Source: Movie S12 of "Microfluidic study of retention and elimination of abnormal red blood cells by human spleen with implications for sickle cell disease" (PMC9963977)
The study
The authors build an oxygen-controlled spleen-on-a-chip. One module has narrow slits; the other, the M-Chip, has human THP-1 macrophages cultured on the floor of a blood channel, with a gas channel above that sets the oxygen level. They compare how healthy (AA), heated healthy and sickle (SS) red blood cells behave in each.

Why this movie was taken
It belongs to the phagocytosis assay on the M-Chip and shows the heated AA cells, healthy red cells heated beforehand as a positive control and a generic model of altered, less deformable cells. The caption says the gas condition is hypoxia; the main text does not state it for this sample. The view is a single grey-scale microscope panel with black side bars, without fluorescent markers. Playback is 64 times real speed; no clock or scale bar is visible in the first and last frames.

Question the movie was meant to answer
What happens over time between a macrophage and a heated red blood cell, and how do the shape and position of each change?

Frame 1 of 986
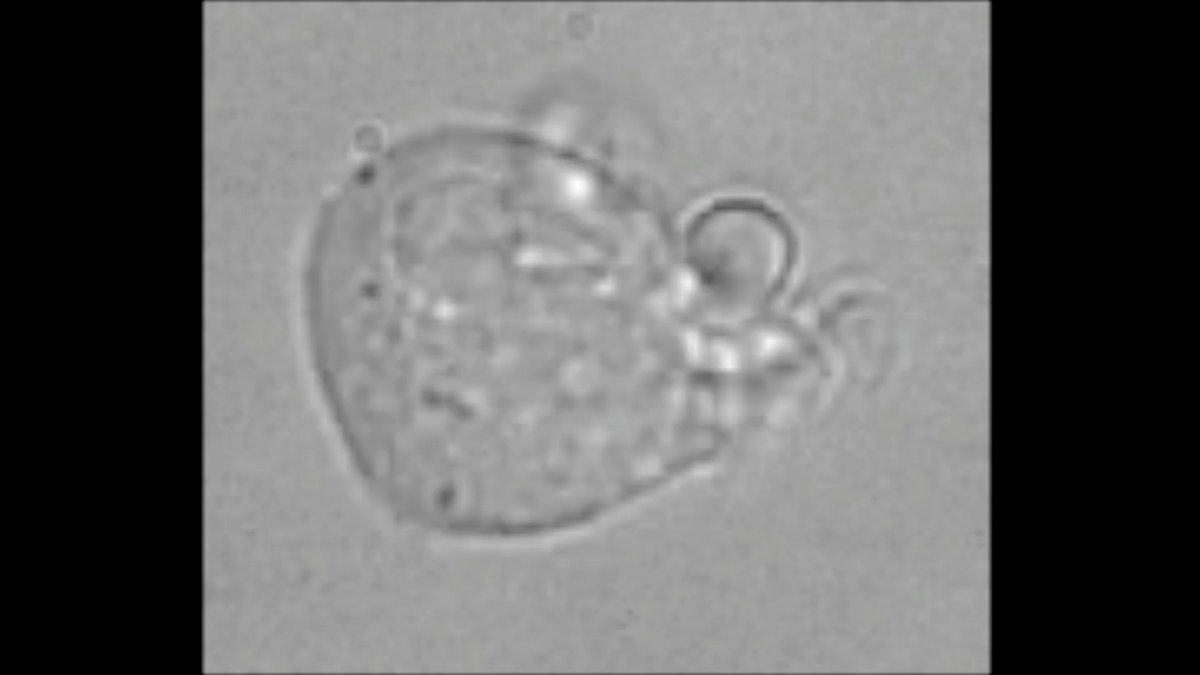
The system is one THP-1-derived human macrophage, standing in for the red-pulp macrophages that clear worn or damaged red cells in the spleen, and a heated red cell as its target. From other work, heating denatures spectrin, so the red cell loses its flexible disc shape, stiffens and tends to round up. Altered surfaces can be recognised through clustered band 3 with bound antibody or complement, or through exposed phosphatidylserine. Receptor binding then drives actin to push membrane around the target, close a phagosome and deliver it to lysosomes. The movie tests whether contact progresses to engulfment, reportedly under hypoxia.

At present the red cell is held against the macrophage but not internalised: most of its outline still bulges into the medium, while its inner margin blurs into the macrophage's edge. Its round profile, without an obvious central dimple, fits a heat-damaged cell. The macrophage is well spread and asymmetric, with a smooth, organelle-poor rim on the far side and a granular, vesicle-rich interior; the oval outline inside is probably its nucleus. The red cell sits beside a narrow, refractile, folded pole, which could be a ruffle, a retracting tail or an early cup. A faint rounded body beyond it could be another red cell or an out-of-focus fold.

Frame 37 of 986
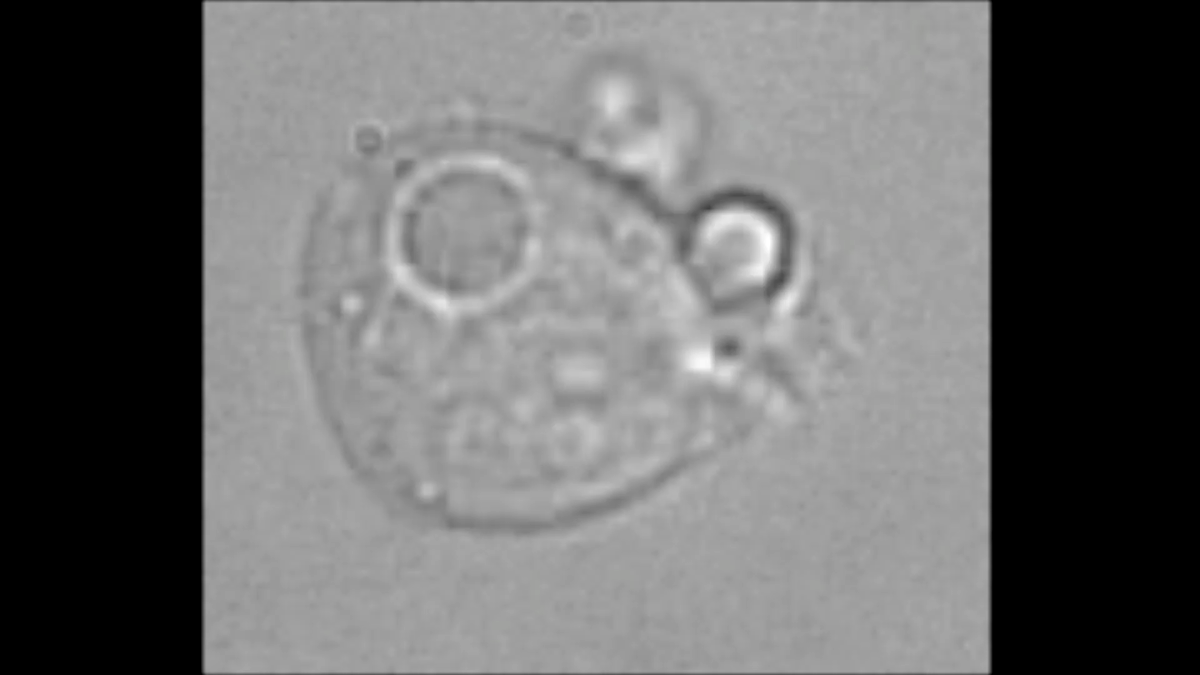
The macrophage is actively working its membrane around the contact but has not yet engulfed the red cell, which stays round and in place with most of its outline exposed. Beside it, the folds gather into a curved trough under the red cell, while a thin flap beyond it extends into a hook, loops and then shrinks back. Such rapid remodelling fits actin-driven ruffling, and a thin band now along the red cell's outer flank may be an early cup arm. The faint rounded body noted earlier was probably this flap, not another red cell. A two-lobed projection also enlarges on the neighbouring margin, perhaps a raised ruffle or bleb.

The late, abrupt contrast change is mostly a focus shift, so the red cell's brighter centre need not mean a shape change. The refocused oval is a sharply bounded sphere whose contrast is opposite to the dense red cell's, so it is probably less dense than the cytoplasm around it. A fluid-filled vacuole would look like this, but so would the nucleus, because nucleoplasm is less dense than cytoplasm in other human cell lines (PMC7732746).

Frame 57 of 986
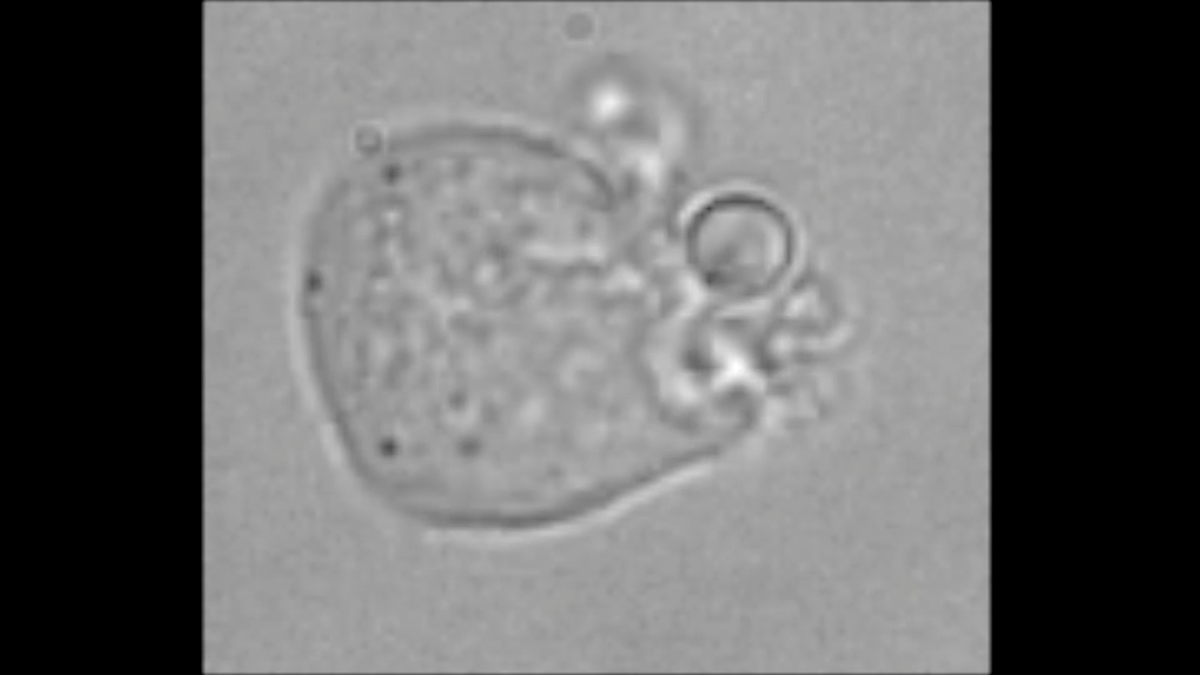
The macrophage is reorganising its front around the contact, but the red cell is still outside: it stays round, in place and about the same size, with nearly its whole outline now traceable. The straight fold running from the contact toward the pole holds for a while, then kinks and bows into a curved bay. Late in the interval, the macrophage margin between the red cell and the two-lobed projection also curls inward, leaving the body blunter. Beyond the red cell, fine folds thicken into loops. Actin-driven ruffling with local actomyosin contraction could do this. It may be cup building, but partial withdrawal from a still-tethered target fits equally well.

The possible cup arm noted earlier does not last. The band on the red cell's outer flank breaks into a bright spot and fades within a few frames. It had built up before the focus shift and outlasts it briefly, so it was probably a real ruffle pressed against the target, then withdrawn. The early refocusing accounts for the red cell's lost bright centre and the sphere's fading; the sphere's faint outline persists for several frames, so its apparent loss is no evidence that a vacuole emptied.

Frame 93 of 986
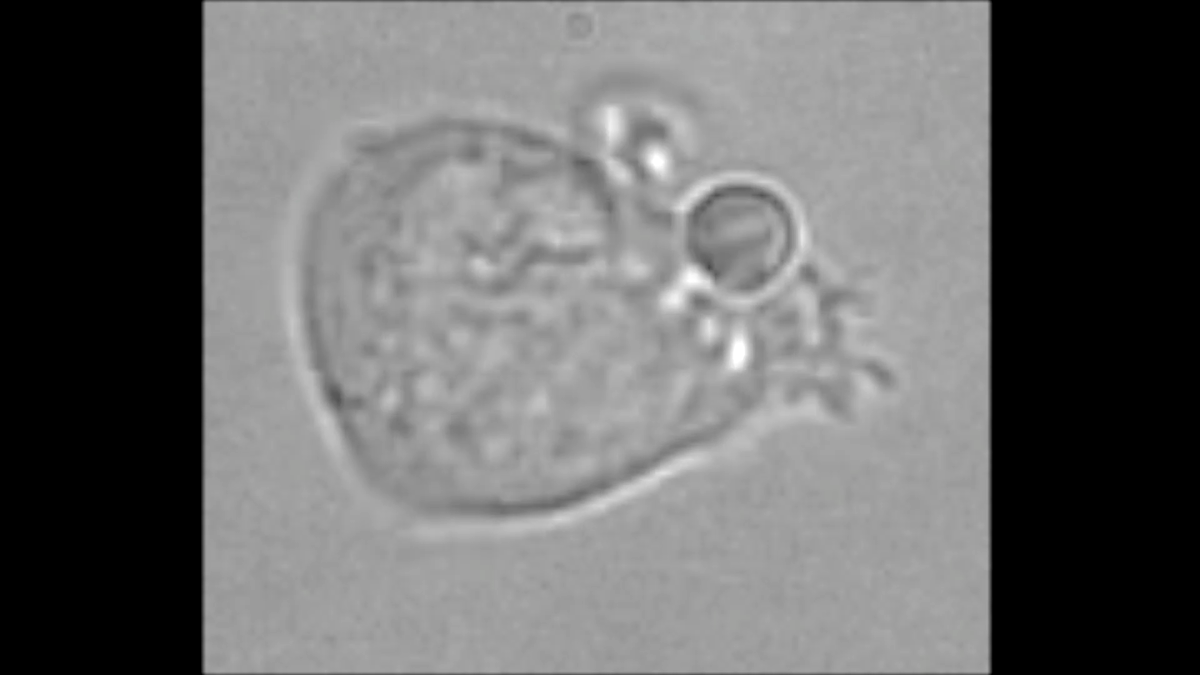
The macrophage is cycling its membrane out and back around a red cell it holds but has not engulfed. The curved bay below the contact fills in, and its folds condense into compact, refractile knots. Meanwhile the curled margin straightens into a slope that reaches the red cell, so the earlier withdrawal was at least temporary. It holds through most of the interval, then the thick edge curls inward again, apparently leaving a thin veil at the contact. Bursts of actin assembly followed by actomyosin contraction could drive this.

Beyond the red cell, the loops give way to fine, straight spikes that later become thicker and more branched. Their tips reach slightly farther out, which favours filopodia-like protrusion over purely passive retraction fibres.

The red cell stays round, similar in size and nearly stationary, with no cup arm visible around its outer side. Firm tethering is therefore clearer than ingestion; its darker interior and sharper halo probably reflect focus.

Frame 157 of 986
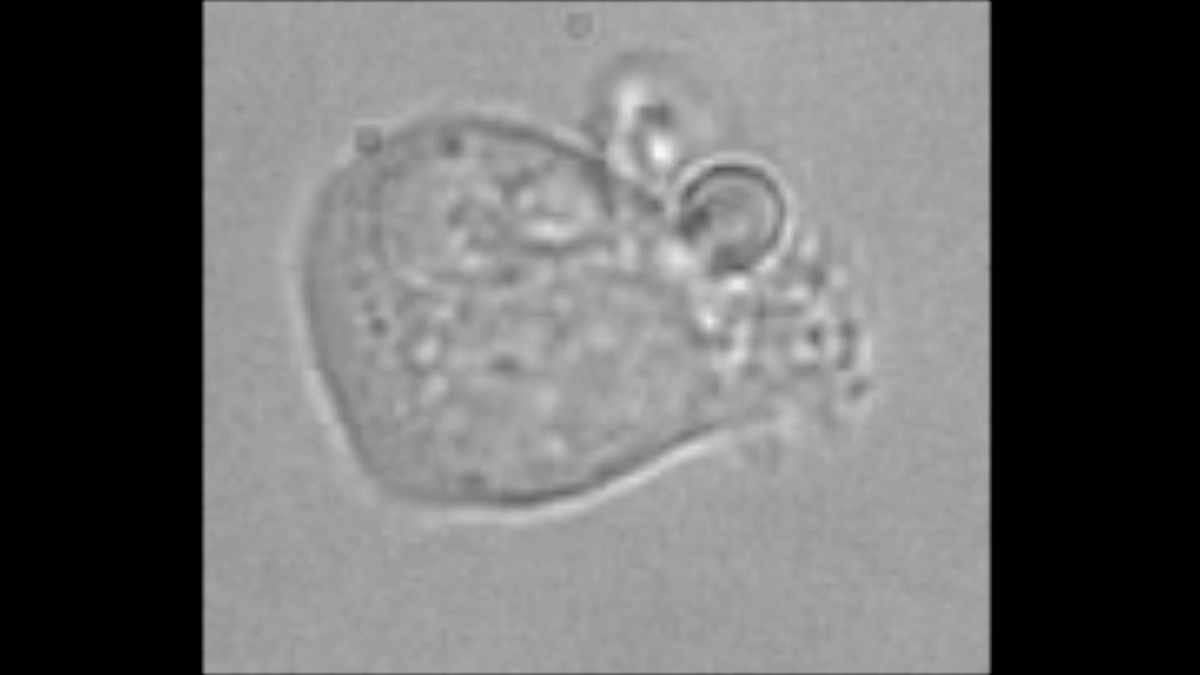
The macrophage is tightening its grip on the red cell, and late in the interval its membrane probably begins to overlap the target's base. The refractile knots under the red cell first merge into a short, stalk-like fold, which then breaks up into granular folds. Between the last two views, the red cell's contact-side margin becomes dark and broken, while its outer arc stays sharp and round. This could be the first shallow cup, with actin pushing membrane around the target, but the red cell riding over a ruffle would look similar.

The red cell shifts steadily toward the two-lobed projection, by about a fifth of its diameter, as if hauled along the margin by the moving membrane. One lobe swings against it midway, then pulls away. The macrophage's thick edge again reaches the contact, extending the cycle noted earlier. At the pole, the spikes give way to a beaded, shorter fringe, consistent with partial retraction. Most of the red cell remains exposed, so engulfment is not established.

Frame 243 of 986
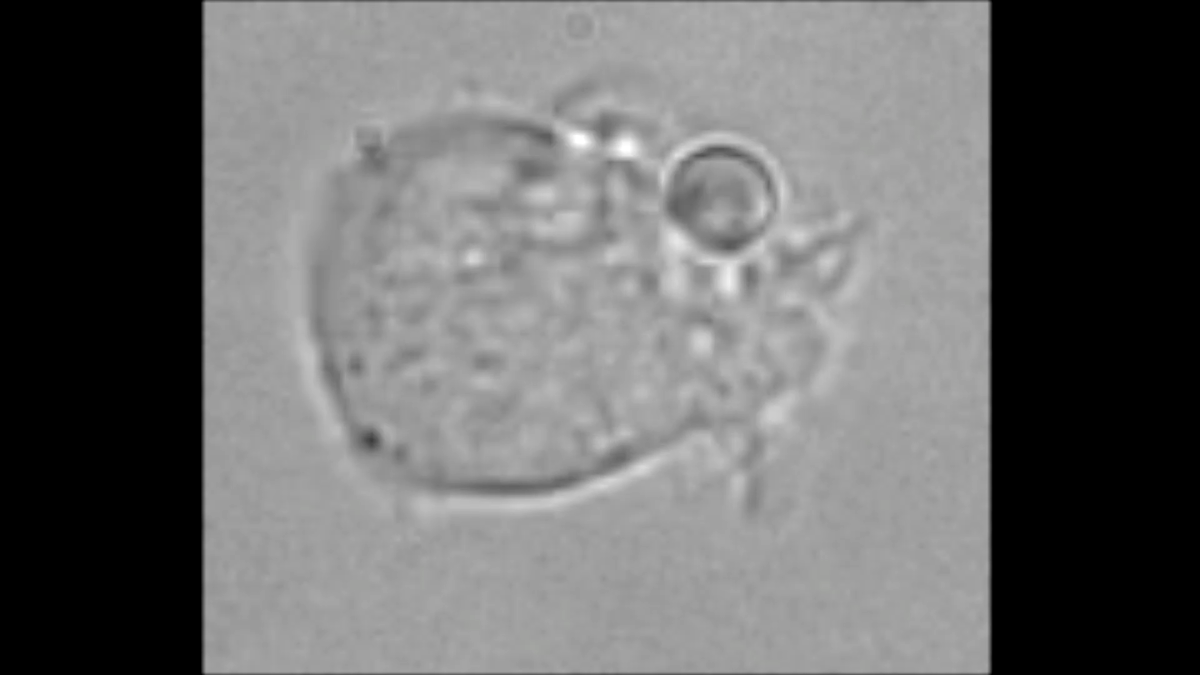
The macrophage loses ground on engulfment but keeps the red cell tethered. The target's broken inner margin closes into a complete, round outline, breaks or fades in places, and ends sharp again. The earlier dark margin was therefore more likely a passing ruffle overlapping the target than a stable first cup.

Midway, a curved ruffle sweeps around the red cell's lower outer flank, a possible cup attempt, but it breaks into knots and withdraws without closing. Behind it, the pole sends out new spikes, some branched or looped. Actin is probably assembling there without the coordinated receptor engagement needed to zip membrane around the sphere, although weak adhesion or the target's position could also stall it.

The two-lobed projection shrinks toward the body and moves away from the contact, probably by actomyosin retraction. The red cell, still round, keeps drifting away from the folds beneath it, by another fifth of its diameter and throughout the interval. It thus slides along the macrophage's margin rather than into the body.

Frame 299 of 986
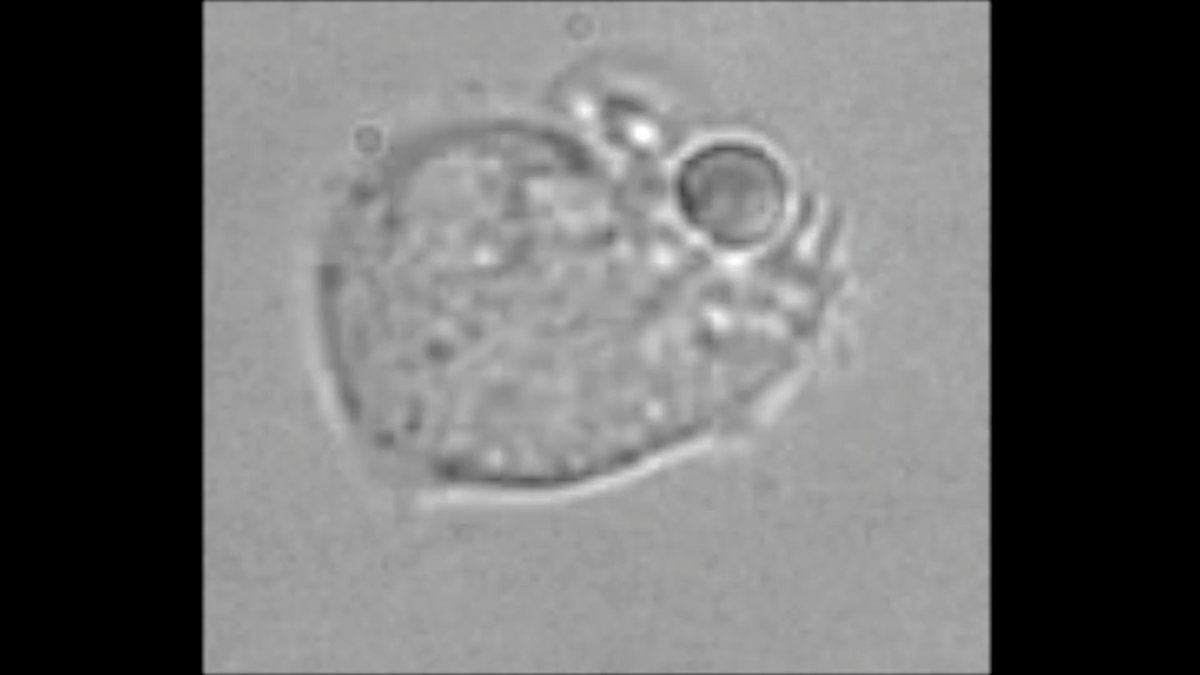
The macrophage is withdrawing protrusions from the far side of its pole while building new ones beside the red cell, but it still hasn't formed a cup. The spike that pointed away from the target shortens and disappears, leaving a smoother margin. By the end, several parallel spikes or ruffle edges stand close to the red cell's outer lower flank. Local actin assembly there, with actomyosin retraction elsewhere, would explain the shift; contact-triggered signalling could bias it, but so could ordinary ruffle turnover.

The two-lobed projection re-extends midway along the red cell's inner flank, folds back, then partly re-emerges. Its earlier shrinkage was therefore one phase of a cycle, not lasting withdrawal. The red cell stays round and exposed, drifting outward by about a tenth of its diameter, so tethering persists without net progress. The straight boundary briefly crossing it is probably a frame artefact.

Inside the macrophage, a small bright compartment and a larger pale one become distinct side by side, probably a vacuole and the nucleus, though focus affects their clarity.

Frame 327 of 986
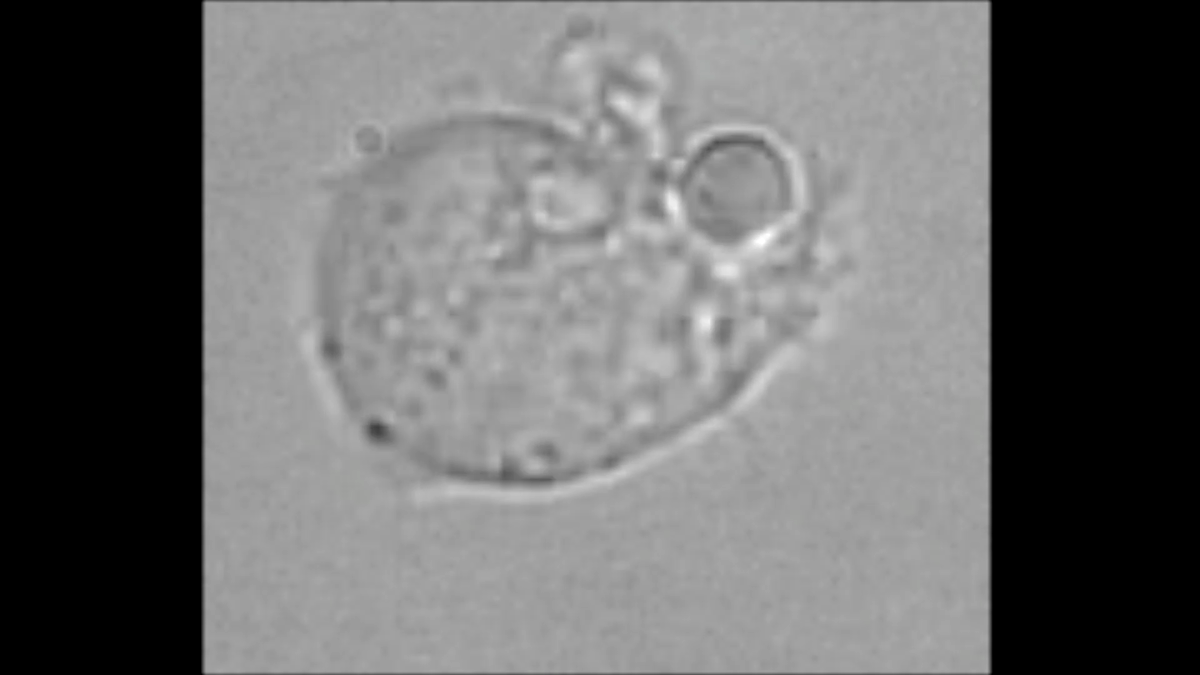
The macrophage pulls in its spikes and strengthens its contact low on the red cell's outer flank. The parallel spikes thin to one long spike, which disappears around mid-interval and leaves short, knotted folds and a slightly shortened pole. Meanwhile a refractile spot appears where these folds meet the red cell, brightens, and ends as a short band along a locally straighter margin; a second bright contact persists on the inner flank. Filopodia-like spikes may be collapsing into an actin-rich ruffle that presses on or overlaps the target. This is a better cup candidate than the earlier sweeping ruffle, but a bright edge could also come from overlapping optics, and most of the round cell remains exposed and barely moves.

The two-lobed projection keeps its looped form, then late on extends outward and crumples, with a strand reaching the red cell's inner edge.

The smaller pale compartment gains a clear oval border, supporting a vacuole, while the larger one fades into granular cytoplasm, so its identity as the nucleus is now less certain.

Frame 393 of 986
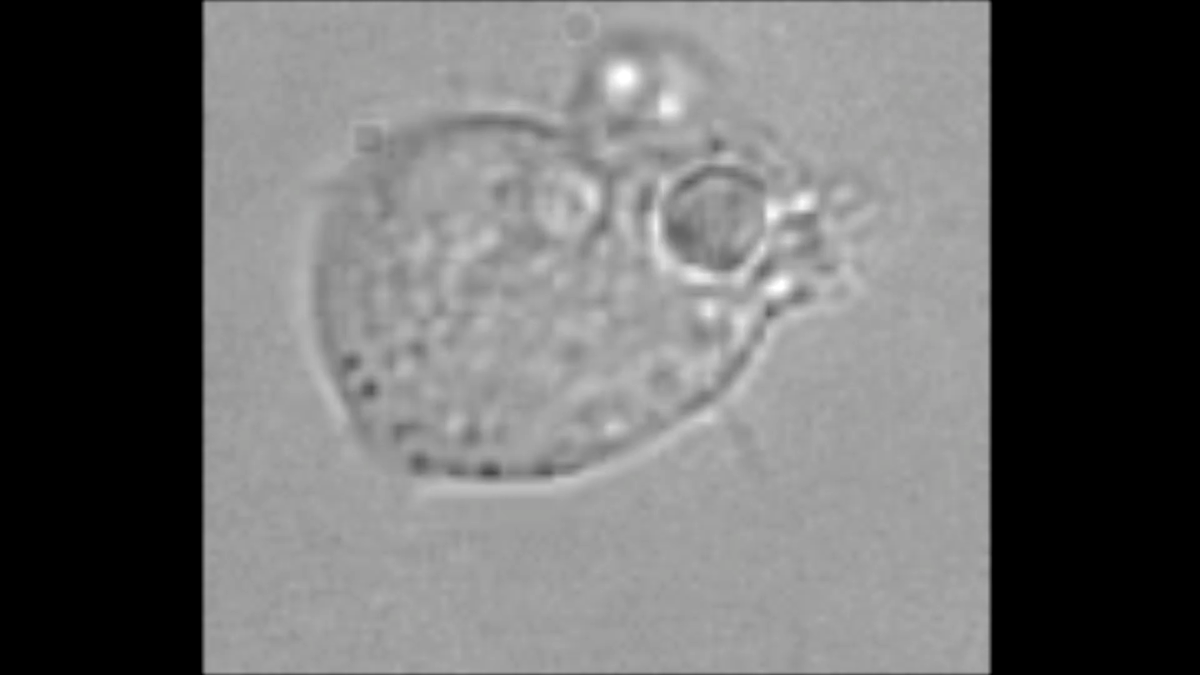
The macrophage now makes real headway, squeezing the red cell and then drawing it inward, probably within a forming phagocytic cup. The bright contact band from the last note first weakens, so it was not a steadily advancing arm. Folds then regather along the red cell's outer lower flank, and the target stretches into a slanted oval with straight sides facing those folds and the two-lobed projection. At its peak the oval is about a quarter longer than wide. Late on, it rounds up again while it shifts toward the macrophage by about a third of its diameter; the movement builds up as the oval relaxes. By the end, refractile protrusions abut its outer flank and a faint margin runs over its upper side.

The long axis grows while the short axis shrinks, leaving the outlined area almost unchanged, which favours true stretching over the tilting of a disc. The heated cell is therefore probably still somewhat deformable. In other macrophages, actin protrusions and myosin constrict soft targets, which can recover their shape as they enter the cup (PMC8585483); a similar squeeze would explain this sequence. Its outline remains visible throughout, so phagosome closure is unproven. The two-lobed projection meanwhile rounds into a smoother, bleb-like body.

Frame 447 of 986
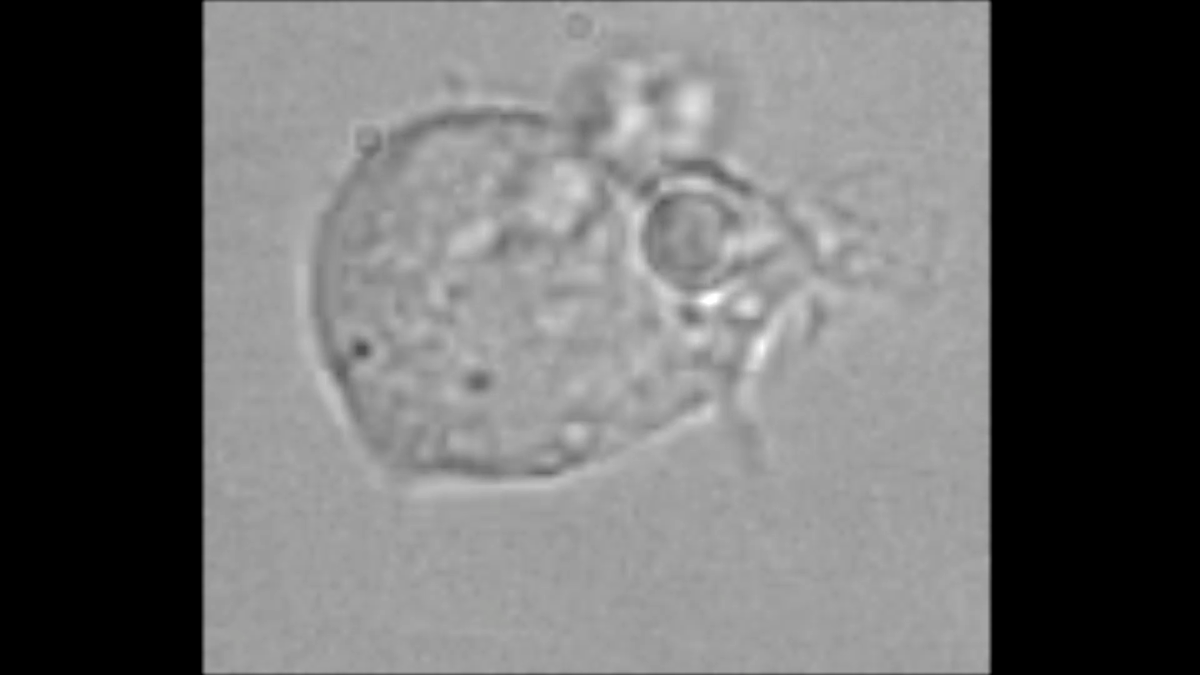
The macrophage has probably carried engulfment to a deep or nearly closed cup. The red cell moves a further third of its diameter into the body, mostly in the first half of the interval, then stops. As it settles, the faint margin over its upper side thickens into a continuous edge running from the two-lobed projection to the pole. The target now lies inside the macrophage's contour, as expected if actin extends membrane around it while contraction draws it in.

A second arc separates along the red cell's outer flank, perhaps the cup wall or a thin fluid gap. By the end, pale folds interrupt that flank and the visible disc looks slightly smaller, through overlap, compaction or focus. It stays round, with no sign of digestion. A ruffle arching above the target could look similar, so sealing is unproven.

Beyond it, the refractile knots spread into a fan of thin veils and spikes, then fade, while the pole tapers. The projection becomes lobed again, so its smooth, bleb-like form was temporary.

